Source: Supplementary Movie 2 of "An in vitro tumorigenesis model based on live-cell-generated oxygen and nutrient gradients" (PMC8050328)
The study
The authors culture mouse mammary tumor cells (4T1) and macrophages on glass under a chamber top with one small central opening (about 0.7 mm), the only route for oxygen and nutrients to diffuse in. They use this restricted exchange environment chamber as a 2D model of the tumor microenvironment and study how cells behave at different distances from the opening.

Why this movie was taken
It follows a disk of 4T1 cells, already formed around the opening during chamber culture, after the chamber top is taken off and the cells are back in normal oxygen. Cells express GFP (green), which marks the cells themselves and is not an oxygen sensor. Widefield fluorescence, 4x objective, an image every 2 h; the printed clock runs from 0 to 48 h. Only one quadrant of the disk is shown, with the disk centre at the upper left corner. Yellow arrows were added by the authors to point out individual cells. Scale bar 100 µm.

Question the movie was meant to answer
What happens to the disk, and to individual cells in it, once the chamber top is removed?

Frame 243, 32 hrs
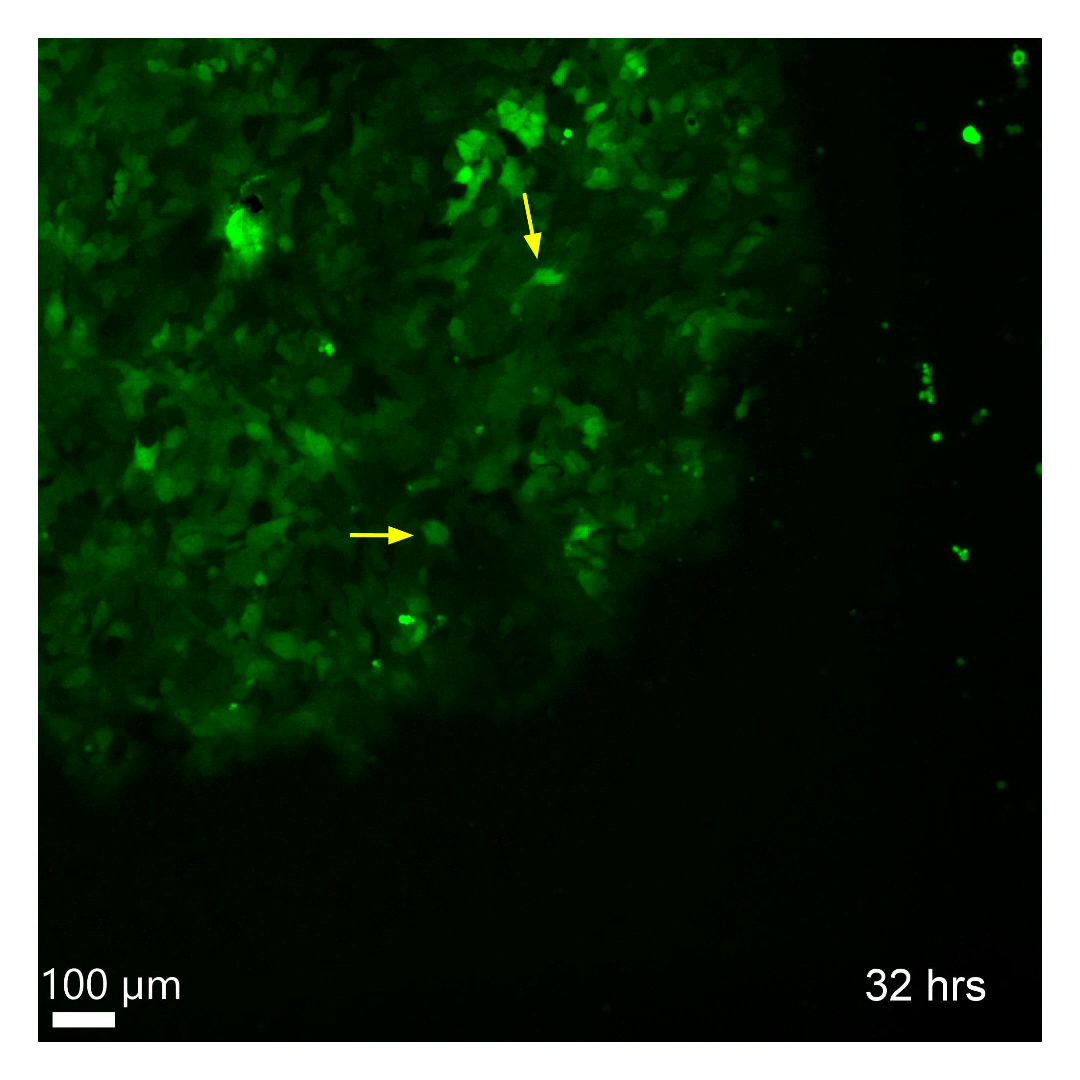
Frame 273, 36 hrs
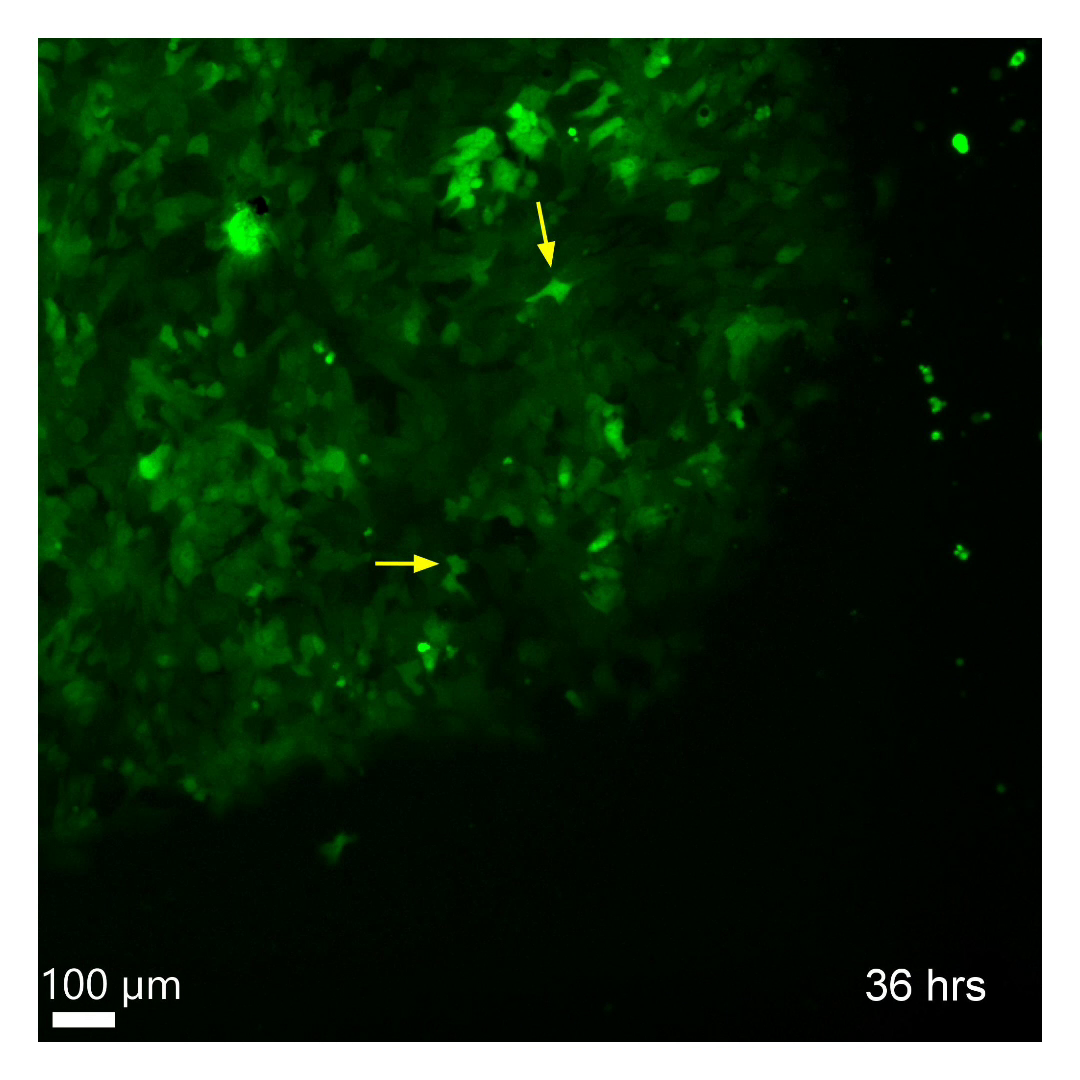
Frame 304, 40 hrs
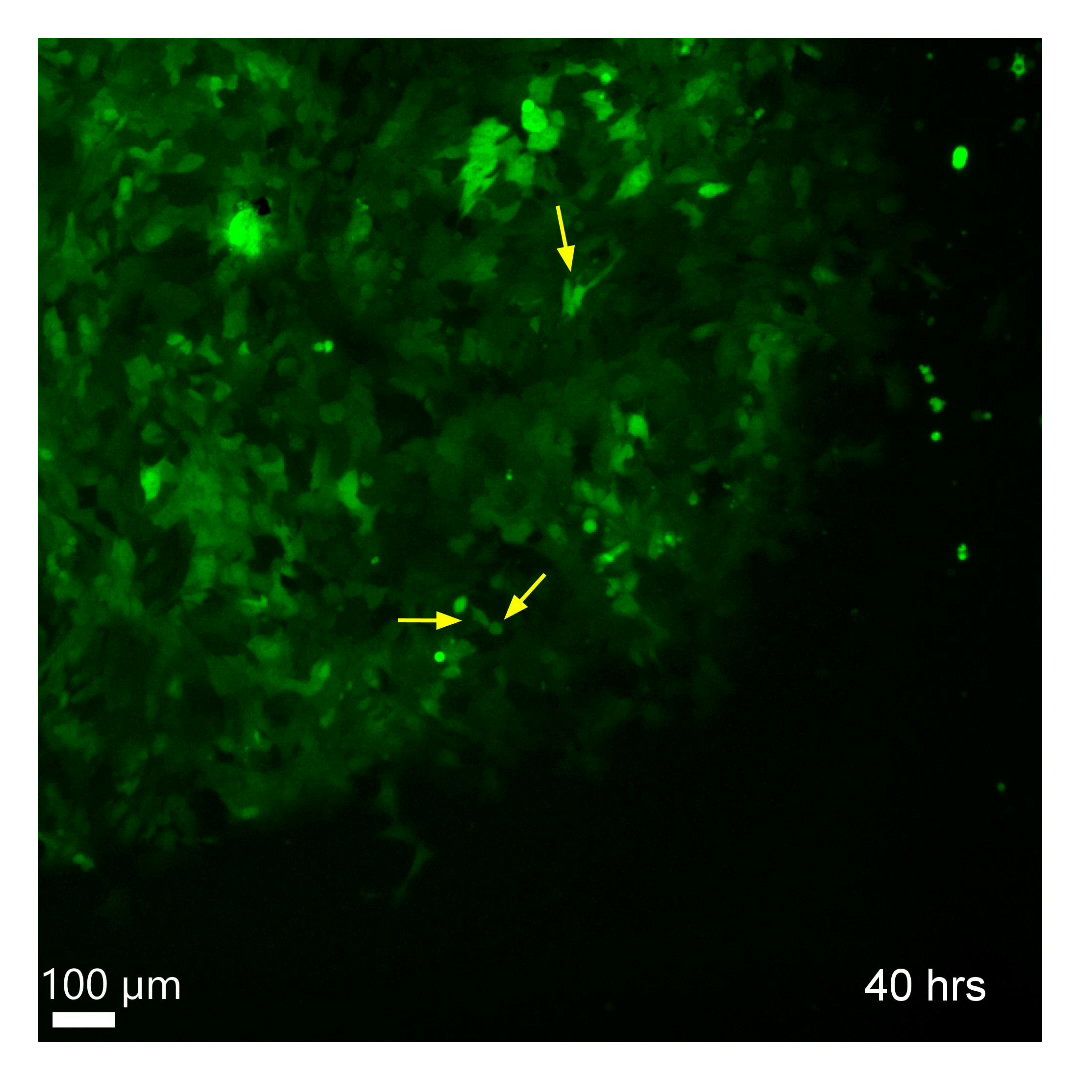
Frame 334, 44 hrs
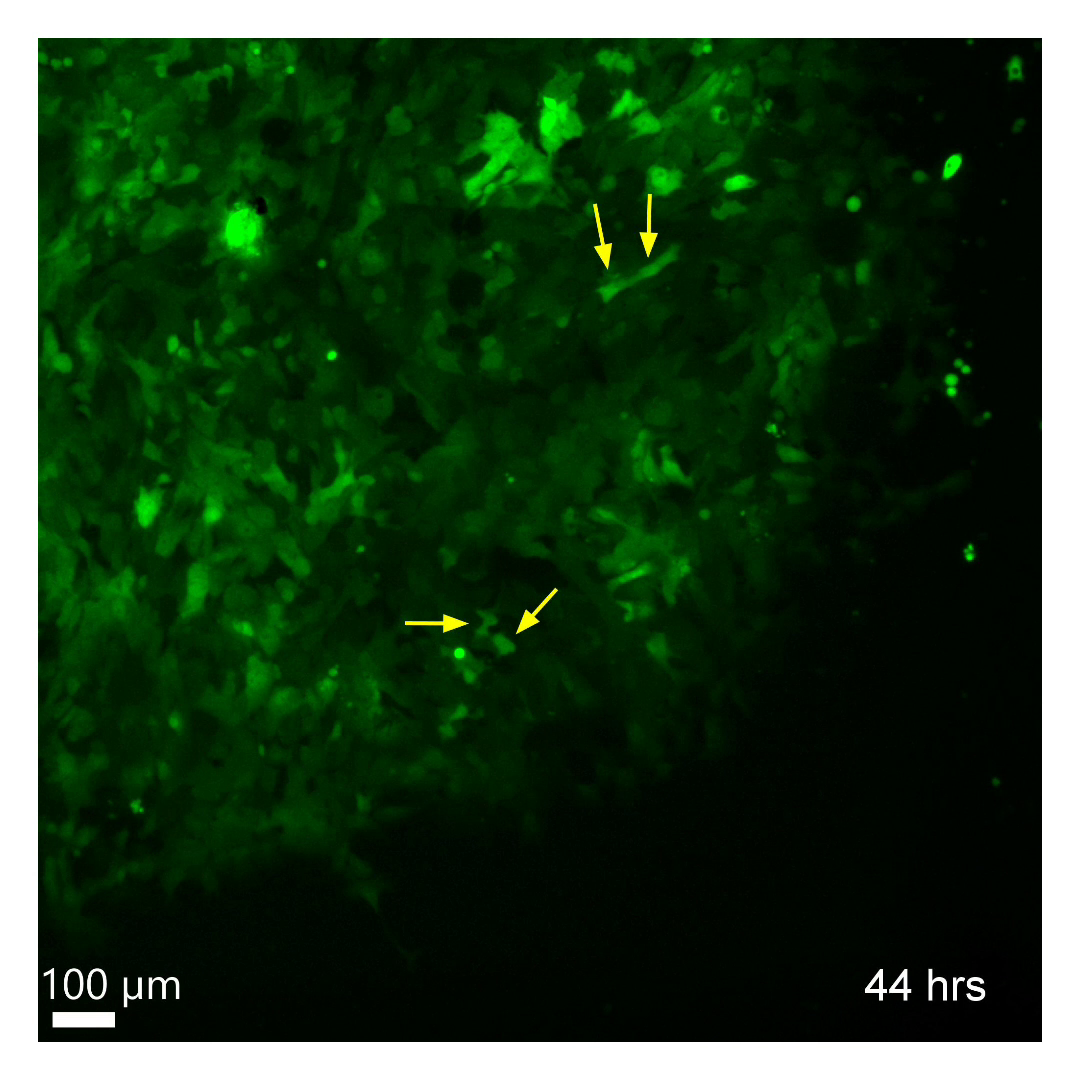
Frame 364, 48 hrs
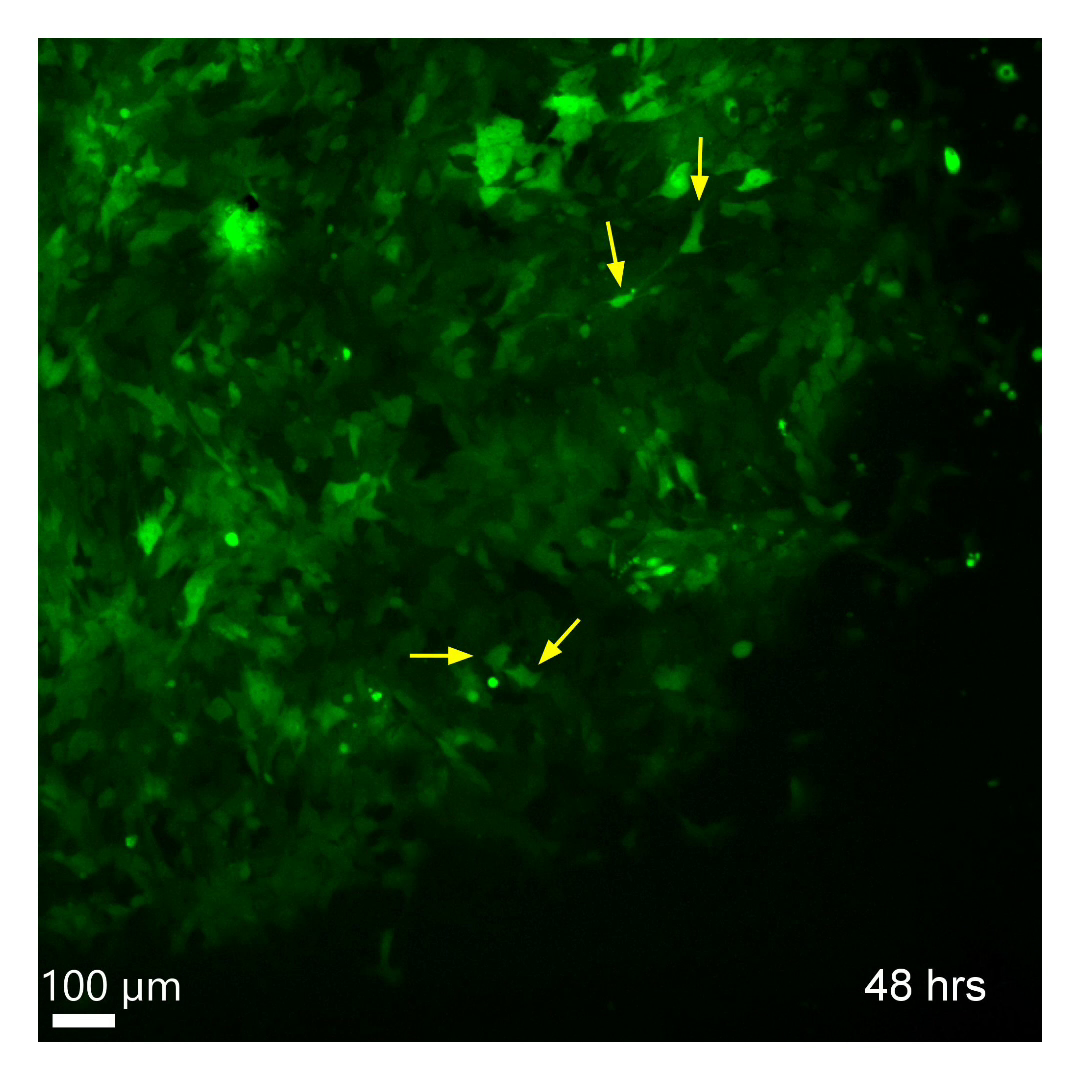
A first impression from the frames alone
The two probable sisters separate along the mother's earlier spindle axis, with thin processes at both ends. Seen: the cell's long axis repeatedly points in a similar oblique direction (20 h, 32 h and 36 to 44 h), at an angle to its net outward travel. At 38 h a compact body keeps a long process on that axis. The two bodies then separate along it, joined by a thread, and at 46 h a faint process also seems to trail from the inner cell on the opposite side. Inference: the axis may be imposed by tissue strain or a persistent track on the glass, and the cell may divide without fully losing its interphase shape. A process on the far side argues that the thread need not be a cytokinetic bridge and may be a retraction fibre or tether.

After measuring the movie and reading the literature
One daughter tumour cell leaves along mother's axis
In one dividing mouse breast tumour cell, two equal daughters first lay side by side at an angle to the mother's long arm, then came into line with it as one of them moved away in the arm's direction, with a thin strand between them.

What cannot be tested comes first. With images every 2 h and only cytoplasmic GFP, the spindle, metaphase and the nature of the thread are out of reach. The pattern did not repeat: sisters came into line with the mother's axis in 1 of 2 arrowed divisions. In the other they stayed about 30-40 degrees off. The only other movie is too coarse.

In the upper arrowed cell the division is solid. Its GFP, 56.4k and 56.5k at 36 and 38 h, returns as two near-equal halves totalling 49.6k, 54.8k and 56.4k at 44, 46 and 48 h, after a dip to 48.0k and 38.5k while the bodies were thin or joined. The signal was not clipped.

The mother's oblique axis is real but interrupted: 41-49 degrees at 18-22 h, lost by the body at 26-34 h, and back at 36 h. Neighbours are loosely aligned the same way, but at 38 h no more than elsewhere in the disk, so a tissue cause is open and strain was not measured.

At 38 h a compact body carries one thick process, about 74 um long, at 34-36 degrees. At 40 h the sisters are two slabs side by side, about 3 degrees from slab to slab, and the process leaves the right one only. Their axis then turns to 17, 28, 37 and 41 degrees as they part from 16 to 148 um. They therefore end on the mother's axis but do not visibly start on it.

With tissue drift removed, the outer sister moves at 31-38 degrees, 130 um right and 102 um up by 48 h. The inner one also moves, about 44 um by 44 h, then holds. The outer sister is past the carried tip of the process by 44 h. Following the mother's process can thus explain the start, not the whole path, and guidance is inference.

A strand between the sisters at 46 and 48 h passes continuity and contrast tests but not path brightness. The far-side filament, clear by eye, fails at 46 and 48 h, so it cannot argue against a cytokinetic bridge. An elongated neighbour became fully round at 38 h, so complete rounding between images is plausible here too.

The paper reports migrating cells that divide; Supplementary Fig. 6 could not be opened. Daughters respreading along retraction fibres (PMC7614879) and protrusions kept through mitosis (PMC7619237) are known. What remains is one modest example in a 2D 4T1 sheet. Imaging every few minutes, for many cells, would decide.

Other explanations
1. Rounding to retraction fibres between images, then respreading along the old footprint (0.45; differs from the best reading only in whether a thick process persists). For: known 2D behaviour; an unarrowed cell elongated at 36 h was round at 38 h. Against: thick bright process beside the compact body at 38 h. Undecided at 2 h.

2. Tissue alignment sets the direction (0.4 as a contributor). For: neighbours within 110 px at 29-50 deg from 24 to 44 h, cell masked; at 36 h coherence 0.20 vs 90th percentile 0.17 elsewhere. Against: coherence 0.09-0.24, at 38 h (0.09) and 34 h (0.10) no higher than the disk median 0.095; direction unstable at 150 px; mother turned away at 26-34 h. Strain not measured.

3. Ordinary outward migration of one sister, process irrelevant (0.3). For: it continues past the carried tip; 1 of 2 divisions fails. Against: the outer sister starts on the process side and keeps within about 12 deg of it.

4. Thread: cytokinetic bridge 0.45, retraction fibre or tail 0.5. The far-side filament cannot decide: statistically weak, and it would not exclude a bridge.

5. Process and tip belong to an overlapping dim cell (0.15). For: separate bulb at 42 h; GFP dip at 42 h. Against: smooth link at 38 h, one elongated body at 44 h.

6. Two separate neighbours (0.05) or artefact (0.03): equal GFP halves, no clipping, stable disk brightness, drift removed.

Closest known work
PMC7614879 (opened), nearest for the most likely reading: retraction fibres hold a memory of the mother's shape and daughters respread along them. Same: daughters return to the mother's geometry. Differs: MCF10A, short times.

PMC7619237 (opened), nearest for the retained process: elongated migrating endothelial, neural crest and other mesenchymal-like cells keep shape and protrusions through mitosis. Differs: marked, minute-scale, unequal daughters; human endothelium in plain 2D culture rounds up.

PMC4872764 (opened): HT1080 and MDA-MB-231 divide elongated in 3D, long axis predicts division; over 90% round up in 2D.

Abstracts only: PMC7521479, PMC4910015, PMC13691091.

Left as new: one 4T1 cell in a spreading 2D sheet whose equal sisters start oblique to the mother's process and line up with it over 8 h.

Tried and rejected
'Spindle axis': no spindle visible and first sister axis is 30-40 deg off. Second arrowed division as a replicate: GFP conserved (34.9k at 38 h, 36.7k at 44 h) but no alignment; an extra bright round body at 40 h leaves its lineage there ambiguous. Unarrowed round cell: rounds fully at 38 h, later lineage not established. Inner sister as fixed: rejected, it moved about 44 um in the tissue frame by 44 h. Movement along the process throughout: rejected after 44 h. Far-side filament as proof against a bridge: rejected. First drift test hit its search limit in several patches and was redone wider. A script that returned nothing and a path test that did not finish were rerun.

